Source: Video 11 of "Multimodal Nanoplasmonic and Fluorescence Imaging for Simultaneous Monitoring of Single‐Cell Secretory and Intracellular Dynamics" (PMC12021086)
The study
The authors built a microscope that images antibody secretion around single living cells with a label-free gold nanohole sensor and, with the same camera, fluorescence inside them. Each cell sits in its own open-top polymer microwell (150 µm diameter).

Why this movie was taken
It is one channel of a set on one rat IgM-secreting B2A2 hybridoma cell, stably transduced with the PIP-FUCCI cell-cycle reporters and otherwise untreated. From the order of the videos and the green colour, this is the PIP-mVenus channel. By design this reporter is stable in G1, very low in S and accumulates again in G2/M; its partner Gem-mCherry, the IgM map, bright-field and a death dye are in other videos. The thin white line is the segmented cell boundary; signal outside it was set to zero. The dashed circle is not explained, but probably marks the microwell. Single panel, 81 frames, one every 15 min, 0 to 1200 min (20 h, printed clock). No scale bar.

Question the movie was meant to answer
How does the PIP-mVenus signal in this cell vary over 20 h, and what does this indicate about its cell-cycle phase?

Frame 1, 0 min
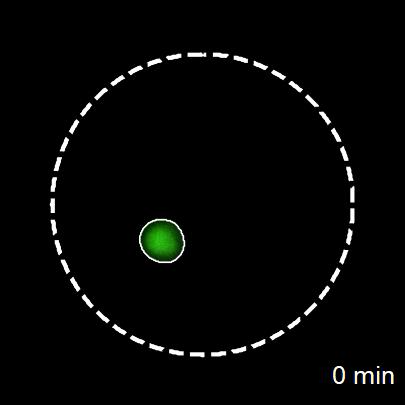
The system is a single B2A2 hybridoma cell, an antibody-secreting line that keeps dividing while it exports IgM, so growth, DNA replication and secretion run side by side. Its PIP-mVenus reporter carries a Cdt1-derived degron. From other work, this degron binds PCNA loaded on DNA at replication forks, and the ubiquitin ligase CRL4-Cdt2 then marks the reporter for destruction. The protein therefore persists in G1, disappears quickly when S phase begins, and builds up again once replication ends. The movie asks whether this cell makes either transition in 20 h, which would allow its secretion to be placed in the cycle.

At the start the cell clearly holds PIP-mVenus, so it is probably not in the middle of S phase. The signal is strongest over a broad central region and fades toward the cell boundary, as expected for a nuclear reporter in a large nucleus, although the thickness of a round cell and out-of-focus light would add to that profile. The cell is single, nearly round and undivided. The companion bright-field movie shows that the dashed circle lies inside the well wall, so if the well is 150 µm wide the cell is only about 18 µm across, a size that does not place it in the cycle. This channel alone cannot separate G1 from G2/M, but Gem-mCherry is near background in the companion movie of the same cell, which favours G1. A fall in signal next would fit G1 ending in S phase; division would instead point to G2/M.

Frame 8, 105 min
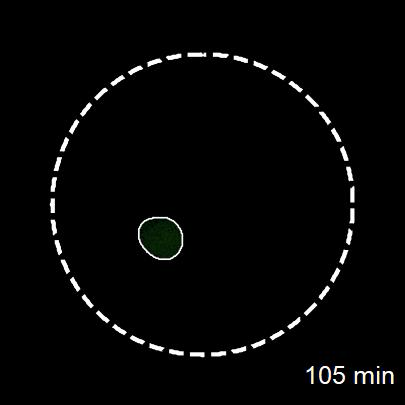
The cell has most likely crossed from G1 into S phase, destroying its PIP-mVenus as replication forks start. The reporter holds at or slightly above its starting level through 60 min, dips by 75 min, falls steeply by 90 min and is almost gone at 105 min. Such a plateau followed by loss within about 45 min fits a switch: PCNA loaded on DNA turns the reporter into a CRL4-Cdt2 substrate, and degradation outpaces synthesis. In other PIP-FUCCI cells the loss at S entry also takes under about 30 min (PMC11219882). In the cell itself, the same pathway removes Cdt1, which helps prevent origins from being licensed twice.

The central peak disappears too, leaving a faint, nearly even signal, probably residual reporter plus autofluorescence. Bleaching should have dimmed the cell from the start, and nuclear envelope breakdown would spread the reporter rather than remove it. Leakage from a dying cell is unlikely: the cell keeps its size and outline, and the companion channel that appears to carry the death dye stays dark, although no stained cell was available for comparison. Gem-mCherry is still close to background in the companion movie, as expected at or just after the end of G1 and not in G2.

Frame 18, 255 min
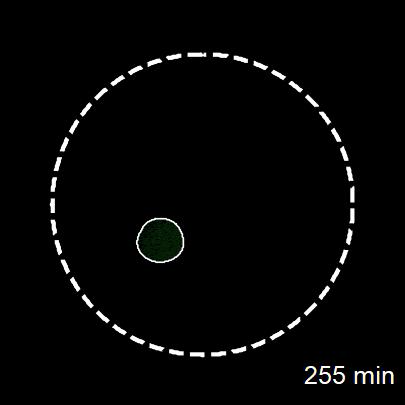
The cell is probably well into S phase and still destroying PIP-mVenus as fast as it makes it. The reporter stays at its floor for all 150 min, perhaps fading slightly further, and no nuclear peak returns. A steady low level is what continuing replication predicts: as long as forks keep PCNA on DNA, CRL4-Cdt2 should clear each new reporter molecule, just as it keeps Cdt1 low and helps block re-licensing. The faint, even remainder is probably mostly autofluorescence and background.

The cell also remains undivided, which further weakens mitosis as the cause of the loss, since mitosis usually finishes within about an hour. Its outline shifts between round and slightly oval, and its projected area rises by roughly a tenth. That would fit growth during S phase, but flattening, mild swelling or a looser segmentation could give the same result. The cell does not shrink or fragment, although only the death dye can confirm viability.

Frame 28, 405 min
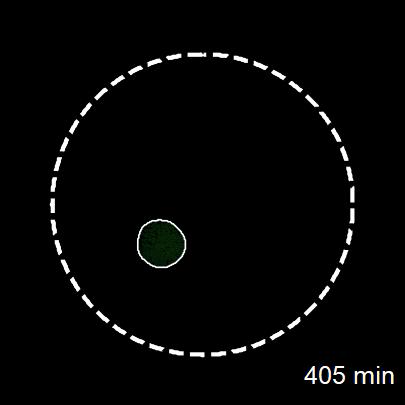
The cell is probably still replicating its DNA, about five hours after it lost PIP-mVenus. The reporter stays at its floor throughout, with no rise beyond flicker and no nuclear peak, so there is no sign yet of entry into G2. From other work, S phase in cultured mammalian cells often lasts 6 to 10 hours, so this is not unusually long. Stalled forks or DNA repair would also keep PCNA on DNA and the reporter low, so the signal alone cannot show that replication is progressing normally.

The cell stays single and keeps enlarging: apart from a small dip at 285 min, its outline widens gradually, adding roughly another tenth in projected area to reach about 20 µm across, if the well is 150 µm wide. This continued trend strengthens growth during S phase over random shape change, although slow flattening or swelling remains possible. If replication finishes, PIP-mVenus should return before the cell divides.

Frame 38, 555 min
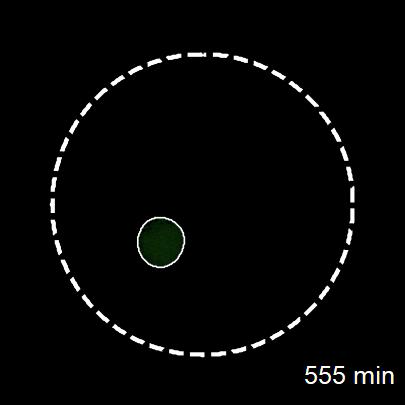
The cell is probably late in S phase, because PIP-mVenus has begun a slow but steady return. The reporter stays near its floor through 450 min, then climbs by roughly a quarter to 555 min, still far below its starting level. Because nearly every frame adds to the rise, it exceeds flicker. It need not mean that replication is over: from other work, CDK phosphorylation weakens Cdt2's hold on PCNA in late S phase, and some CRL4-Cdt2 substrates re-accumulate before G2 (PMC8871960). Destruction would then be slackening, and synthesis starting to win, while some forks still run. Recovery should be slower than the earlier loss, because it depends on making new protein.

The rise is small and broad, without a clear nuclear peak, so more autofluorescence or a thicker cell could also contribute. The cell stays undivided, and its projected area levels off while its outline varies, so growth no longer shows in outline. A continued climb with a nuclear peak would support entry into G2; a return to the floor would not.

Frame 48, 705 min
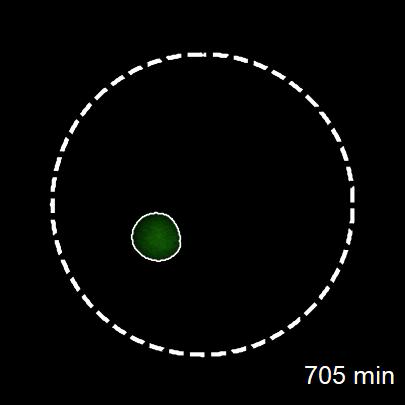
The cell has very probably finished replicating its DNA and entered G2, because PIP-mVenus is now clearly accumulating. The reporter continues its slow climb through 600 min, then from about 630-645 min gains roughly three times faster through 660 and 675 min to 705 min. A central peak returns with it, as expected for new protein gathering in the nucleus. Once forks finish and PCNA leaves the DNA, CRL4-Cdt2 loses its substrate and ordinary synthesis refills the pool, so the gain takes longer than the earlier loss.

Because the fast rise starts only after 600 min, S phase probably lasted about 8.5 to 9.5 hours. The outline changes shape but projected area barely changes, so shrinkage is not concentrating the signal, although cell thickness and focus are not measured. The cell remains undivided, which rules out a new G1. The reporter need not follow native Cdt1 exactly: from other work, a second ligase, CRL1-Skp2, can keep Cdt1 low in late S phase (PMC8871960), and in G2 geminin and CDK activity block re-licensing.

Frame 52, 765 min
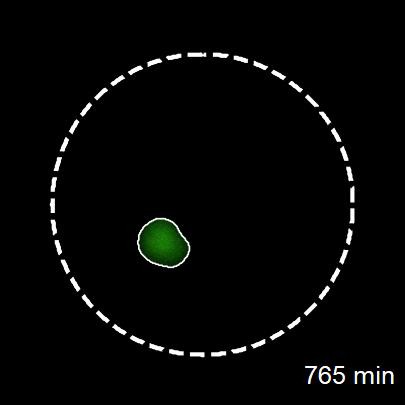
The cell is most likely advancing through G2, still making PIP-mVenus with no replicating DNA to trigger its destruction. The reporter climbs from 705 to 750 min and changes little more by 765 min. This sustained gain strengthens the case that S phase has ended, and makes flicker or a passing focus change a poor explanation.

Between 750 and 765 min the cell abruptly pushes out a broad lobe, with an indentation on one side. The single PIP-mVenus peak stays in the main body while the lobe is dimmer, as expected if the lobe is mostly cytoplasm and the nucleus remains whole. The lobe is probably a cortical protrusion, driven by actomyosin contraction or a locally weakened cortex, as in other motile lymphoid cells. Early cytokinesis is unlikely: the indentation is one-sided, there are not two reporter masses, and nuclear envelope breakdown should have spread the signal first. Without a DNA or Gem-mCherry signal, mitotic timing remains open.

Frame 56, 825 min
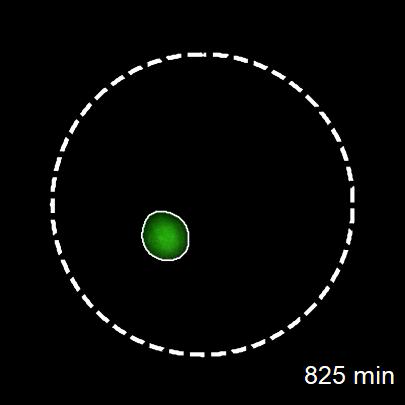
The cell is most likely still in G2, with PIP-mVenus synthesis continuing to outpace its destruction. The reporter climbs through most of the hour, with only a pause in the whole-cell average at 795 min, and is brightest at 825 min. Projected area is about 5% larger at 795 min and otherwise barely changes, so concentration by shrinkage does not explain the gain, though rounding or focus could add some.

The lobe is gone by 780 min and the cell is again a single, nearly round body. That reversal supports a transient cortical protrusion and argues against cytokinesis.

At 795 and 810 min the reporter sits clearly to one side, nearly 3 µm off-centre, leaving a dim crescent opposite, then lies near the centre at 825 min. Cell thickness alone would hardly produce this in a round cell, and Gem-mCherry lies in the same off-centre place in the companion movie, so the reporter is probably held in an intact nucleus that shifts as the cell moves or rolls. The dim side may be cytoplasm rich in secretory organelles, as in plasma cells, but that is a guess. Nothing yet shows mitotic entry.

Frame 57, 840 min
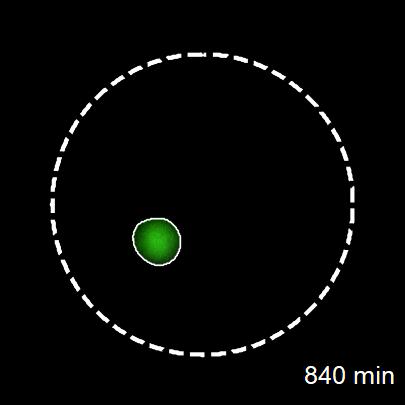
The cell is most likely still in G2, holding its PIP-mVenus with no new transition. The reporter is about as bright as at 825 min, with any gain no larger than frame-to-frame flicker, so one interval cannot show whether accumulation is levelling off. A single peak persists near the centre and dims toward the boundary, which fits an intact nucleus. Nothing suggests that the reporter has dispersed, as nuclear envelope breakdown should cause, or split into two masses.

The whole cell shifts by about 4 µm, roughly a fifth of its diameter, and its outline becomes slightly rounder with almost no change in area. Hybridoma cells adhere weakly, so this could be slow crawling driven by the cortex or passive rolling and drift; the absence of a clear protrusion leaves both open. The slight rounding is within its earlier shape changes, so it is not evidence of mitotic rounding.

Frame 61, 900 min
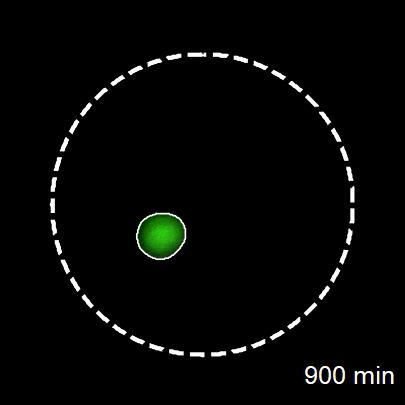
The cell is most likely still in G2 and still adding PIP-mVenus, so the near-level reading at 840 min was not the end of accumulation. The reporter changes little through 870 min, then is modestly brighter at 885 and 900 min, while projected area stays almost constant. Concentration by shrinkage is therefore unlikely, though thickness or focus could contribute to so small a gain. Continued accumulation would mean that the reporter has not yet reached a balance between synthesis and its slow turnover.

A single peak persists, slightly off-centre by 900 min, as expected for one intact nucleus. The cell has now spent about 4.5 to 5 hours recovering the reporter without dividing, a plausible but fairly long G2. Checkpoint delay is possible, but nothing here tests it.

The cell wanders back and forth by a few micrometres without a protrusion, which favours passive jostling or non-persistent motility over directed crawling.

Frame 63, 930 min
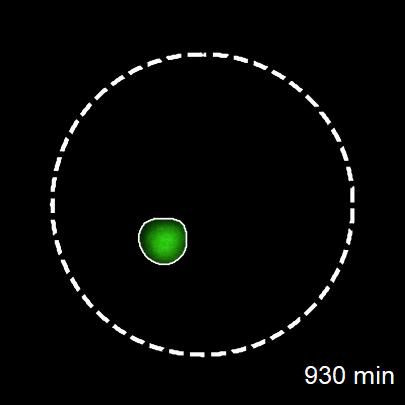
The cell is most likely still in G2, holding PIP-mVenus at about its 900 min level without a new transition. Any change in brightness stays within frame-to-frame flicker, so synthesis may be nearing balance with turnover, but 30 minutes is too short to tell. The single peak neither disperses nor splits, so there is still no sign of nuclear envelope breakdown or division.

The cell boundary changes more than the reporter: it bulges slightly on one side at 915 min, then flattens along one edge by 930 min, with little change in projected area. The reporter peak now lies away from the flattened edge, leaving a dimmer rim beside it, which fits an off-centre nucleus with cytoplasm under that edge. Local changes in cortical tension probably reshape the cell, though segmentation could exaggerate the straight edge. This irregular outline is the opposite of mitotic rounding, so it gives no support for mitotic entry.

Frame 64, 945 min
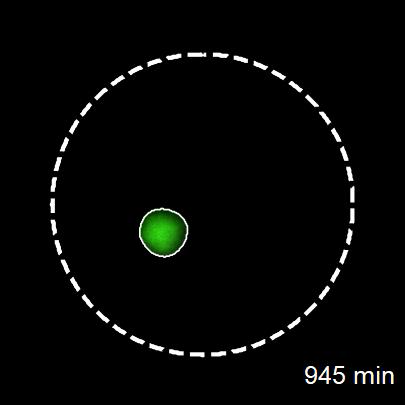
The cell is most likely still in G2, holding PIP-mVenus at about the same level. The reporter neither falls nor splits in this interval, which is too short to show whether slow accumulation continues.

The cell relaxes from its flat-edged shape to a nearly circular one with little change in projected area, so the flattening was transient, or partly a segmentation effect. The whole cell also moves by about 3 µm, toward the side that had been flat. Meanwhile the reporter peak shifts from one side of the cell to the other, leaving a dim crescent opposite. An intact, off-centre nucleus carried round as the cell rolls would explain this, although the nucleus could instead be moving within the cell.

Rounding is expected at mitotic entry, but this cell has rounded up before, and the reporter remains confined to one side rather than dispersed. Mitosis is therefore not supported yet.

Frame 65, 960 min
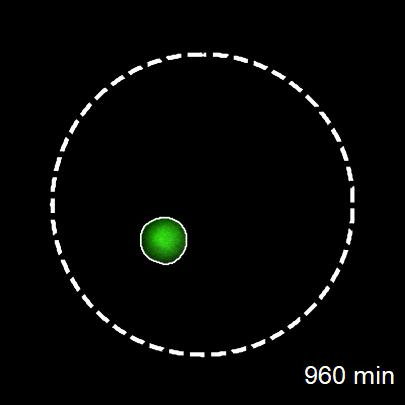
The cell is most likely still in late G2, holding its PIP-mVenus without a new transition. The reporter peak is as bright as at 945 min, or slightly brighter, but the gain is within flicker and projected area falls by roughly 4%, so slight rounding or concentration could account for it.

The peak moves about 2 µm relative to the cell outline, crossing to the opposite side of the cell's centre and ending about 1 µm from it, so the dim crescent of 945 min is replaced by a fainter asymmetry in another direction. The whole cell shifts back by about 3 µm at the same time. So quick a change fits an off-centre nucleus carried round as a weakly held cell rolls, although movement of the nucleus inside the cell is still possible.

A near-circular cell with a nearly central peak can resemble early mitosis, because reporter released by nuclear envelope breakdown would also look brightest where a round cell is thickest. Dispersal should lower the peak, however, and it has not fallen. Gem-mCherry in the companion movie is also still concentrated in one nucleus about 10 µm across, so mitotic entry is unlikely here.

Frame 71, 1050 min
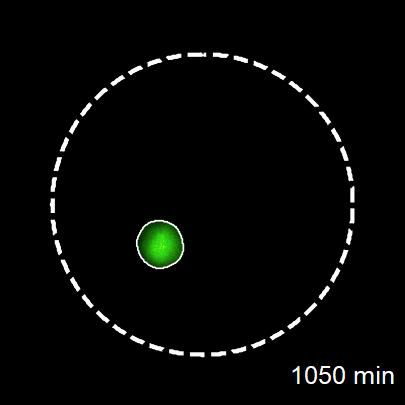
The cell is most likely still in G2, because it keeps adding PIP-mVenus for another 90 minutes without destroying it or dividing. The average and the peak each rise by roughly 8% between 960 and 1050 min while projected area barely changes. Single steps are within flicker, but the trend is not, so synthesis still slightly exceeds turnover.

The cell has spent about 7 to 7.5 hours recovering the reporter, which is long beside endothelial cells, where G2 averages 1.8 h (PMC11564245). It may be less unusual here: another cell in the same study, in the Video 9 movie, holds a rising or high reporter for about 9.5 h before it divides. A checkpoint delay is possible, perhaps from light stress or isolation, though both are guesses. Damage repair that loads much PCNA onto DNA should lower the reporter, so its persistence argues against extensive repair of that kind, but not against a delay.

The cell forms a blunt corner at 1005 min, becomes oval by 1020 min and is nearly round again at 1050 min. Its cortex is therefore still remodelling, without lasting mitotic rounding or a furrow.

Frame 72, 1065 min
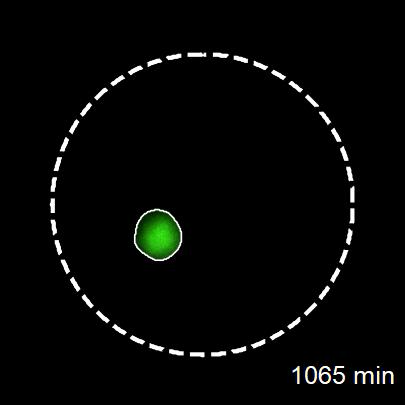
The cell is most likely still in G2, keeping its PIP-mVenus while its cortex changes shape. The reporter's peak is slightly lower than at 1050 min and looks a little broader. Projected area rises by roughly 5%, so a slightly flatter cell or a small focus change could explain this without reporter loss. The first step of nuclear envelope breakdown could also broaden the peak, but the signal still sits off-centre with a dim crescent on one side, so it has not dispersed through the cell.

The cell moves about 4 µm and lengthens slightly along its direction of travel, with flattened flanks. The dim, probably cytoplasmic side lies toward the leading edge. Slow crawling with the nucleus trailing would fit, but one step cannot separate it from rolling or drift. The elongation is mild, with no furrow or second reporter mass, so it does not suggest anaphase.

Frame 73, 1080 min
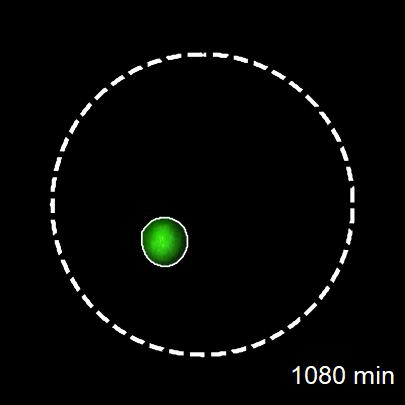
The cell is most likely still in G2, with its PIP-mVenus retained in one intact nucleus. The reporter peak is slightly brighter and tighter than at 1065 min, while projected area falls by about 2-3%, undoing roughly half of the earlier widening. That partial reversal suggests the broader peak came from flattening or focus, and it weakens the idea that nuclear envelope breakdown had begun. The cell is also rounder, but no more than in previous passing episodes.

The cell reverses direction and moves about 4 µm. Its reporter peak moves only about 1.5 µm, so the dim, probably cytoplasmic crescent switches sides and again faces the direction of travel. Cytoplasm could be advancing ahead of a lagging nucleus, or the cell could be rolling with its nucleus low, near the floor. Part of the shift may be apparent: in the companion movie Gem-mCherry sits about 1 µm nearer the centre, as if the cell moved between exposures. The quick reversal makes persistent directed crawling less likely, although back-and-forth motility remains possible. There is still no furrow or second reporter mass.

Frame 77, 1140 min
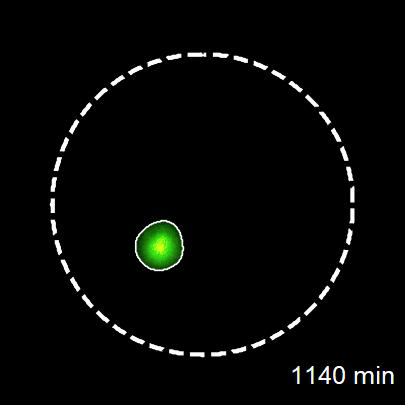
The cell is most likely still in G2, and its PIP-mVenus keeps rising. The average signal over the cell grows by about 12% between 1080 and 1140 min while projected area gains only a few percent, so continued synthesis into an intact nucleus is the simplest explanation, with focus or nuclear position adding to it.

A sharp central core appears faintly at 1095 min, strengthens by 1110 min and persists through 1140 min. It should not be read as a nucleus becoming compact: the display changes abruptly at its brightest levels, so a smooth nuclear peak that crosses that step looks like a separate core. Gem-mCherry in the companion movie gives a nucleus that stays about 11 µm across, without narrowing, so condensation before mitosis or death has no support here.

Nuclear envelope breakdown should spread the reporter, and the peak remains single. By 1140 min the cortex has formed flattened edges and a blunt corner, without a furrow or second reporter mass, so mitosis remains unsupported.

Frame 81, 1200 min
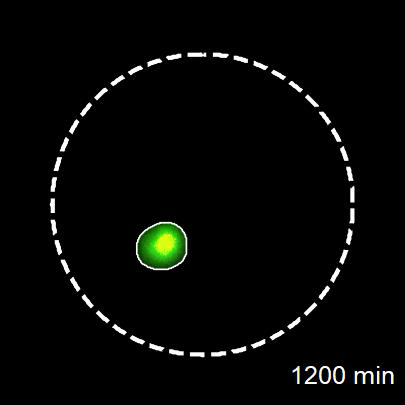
The cell most likely ends the movie still in G2, with PIP-mVenus held in one intact nucleus. The reporter dips by 1170 min, then its peak returns by 1185 min brighter and nearly 3 µm off-centre, with a dim crescent opposite, and is brightest of all at 1200 min. A dip and rebound within 30 minutes, with projected area growing by only a few percent, is too fast for synthesis alone, so the nucleus probably also changed focus or position as the cell rolled. The longer upward trend still fits slow accumulation. The brightest region again overstates how compact the nucleus is: in the companion movie Gem-mCherry fills a nucleus of about 12 µm, more than half the cell's diameter.

Over 20 h, the reporter supports G1 ending at about 75-105 min, S phase lasting until about 600-650 min, and G2 thereafter. Gem-mCherry in the same cell agrees: it is near background at the start, rises from about 120-135 min and continues upward without the loss that division should bring. That G2 would have lasted at least 9 to 10 h, which is long, but the Video 9 cell also keeps its reporter high for about 9.5 h before dividing, so delay or arrest is possible rather than shown. No furrow or second reporter mass appears.

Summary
This hybridoma cell carries PIP-mVenus, which persists until PCNA is loaded on DNA; CRL4-Cdt2 then marks the reporter for destruction (known from other work). The cell holds reporter for 60 min, then destroys nearly all of it by 105 min, the pattern expected when a late-G1 cell starts replication. The reporter stays at its floor until about 450 min, while the cell's projected area begins a rise of roughly a fifth that levels off by 555 min. The cell then regains reporter slowly until about 600 min, perhaps as CRL4-Cdt2 weakens in late S phase, and about three times faster from about 630-645 min, as expected once replication ends and synthesis refills the pool. The loss takes about 30-45 min but the recovery takes hours, which fits triggered destruction followed by slow synthesis. The cell passes its starting level by about 900 min and is still gaining reporter at 1200 min, in one intact, slightly off-centre nucleus. Its cortex changes shape throughout, including a brief lobe at 765 min, but it never divides.

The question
PIP-mVenus goes from high to very low to high again, which most likely means late G1 until about 75-105 min, S phase until about 600-650 min, then G2. The movie alone answers the question partly. The signal pattern is clear: high at 0-60 min, lost by 105 min, low through 555 min, climbing fast from about 630-645 min and high at 900-1200 min. The absence of division makes the second high period G2 or early mitosis rather than a new G1. DNA repair can also load PCNA and destroy the reporter, but Gem-mCherry in the companion movie of the same cell supports the assignment: it is near background until about 105 min, then rises to the end. The companion channel that appears to carry the death dye stays dark, which fits a living cell, although no stained cell was available for comparison.

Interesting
1. The cell stays undivided for about 9 to 10 h after the fast recovery begins. This is long for G2 (1.8 h on average in endothelial cells, PMC11564245), but the cell in Video 9 also keeps a rising or high reporter for about 9.5 h before dividing. A long G2 may therefore be common in these cells or under this imaging; arrest is only a guess. Comparing division times at different light doses, and testing whether checkpoint-kinase inhibitors release the cell, would help.

2. PIP-mVenus does not level off: it gains steadily from 900 to 1200 min, at about a third of its fastest rate. Synthesis therefore still exceeds turnover late in G2 (moderate confidence). The sharp core seen from 1095 min is mainly this rise crossing the brightest step of the display, because the Gem-mCherry nucleus does not shrink. Raw intensities summed over z-stacks would give the true rate.

3. The reporter peak switches sides while the cell moves back and forth by 3-4 µm, notably at 930-960 and 1065-1080 min, and lies nearly 3 µm off-centre at 795-810 and 1185 min. Gem-mCherry is broadly displaced with it, so an off-centre nucleus in a rolling cell seems likely (moderate confidence), although movement between exposures could add about 1 µm. Secretory organelles may fill the dim side. Imaging the nucleus and Golgi beside the IgM map would test whether secretion follows that side.

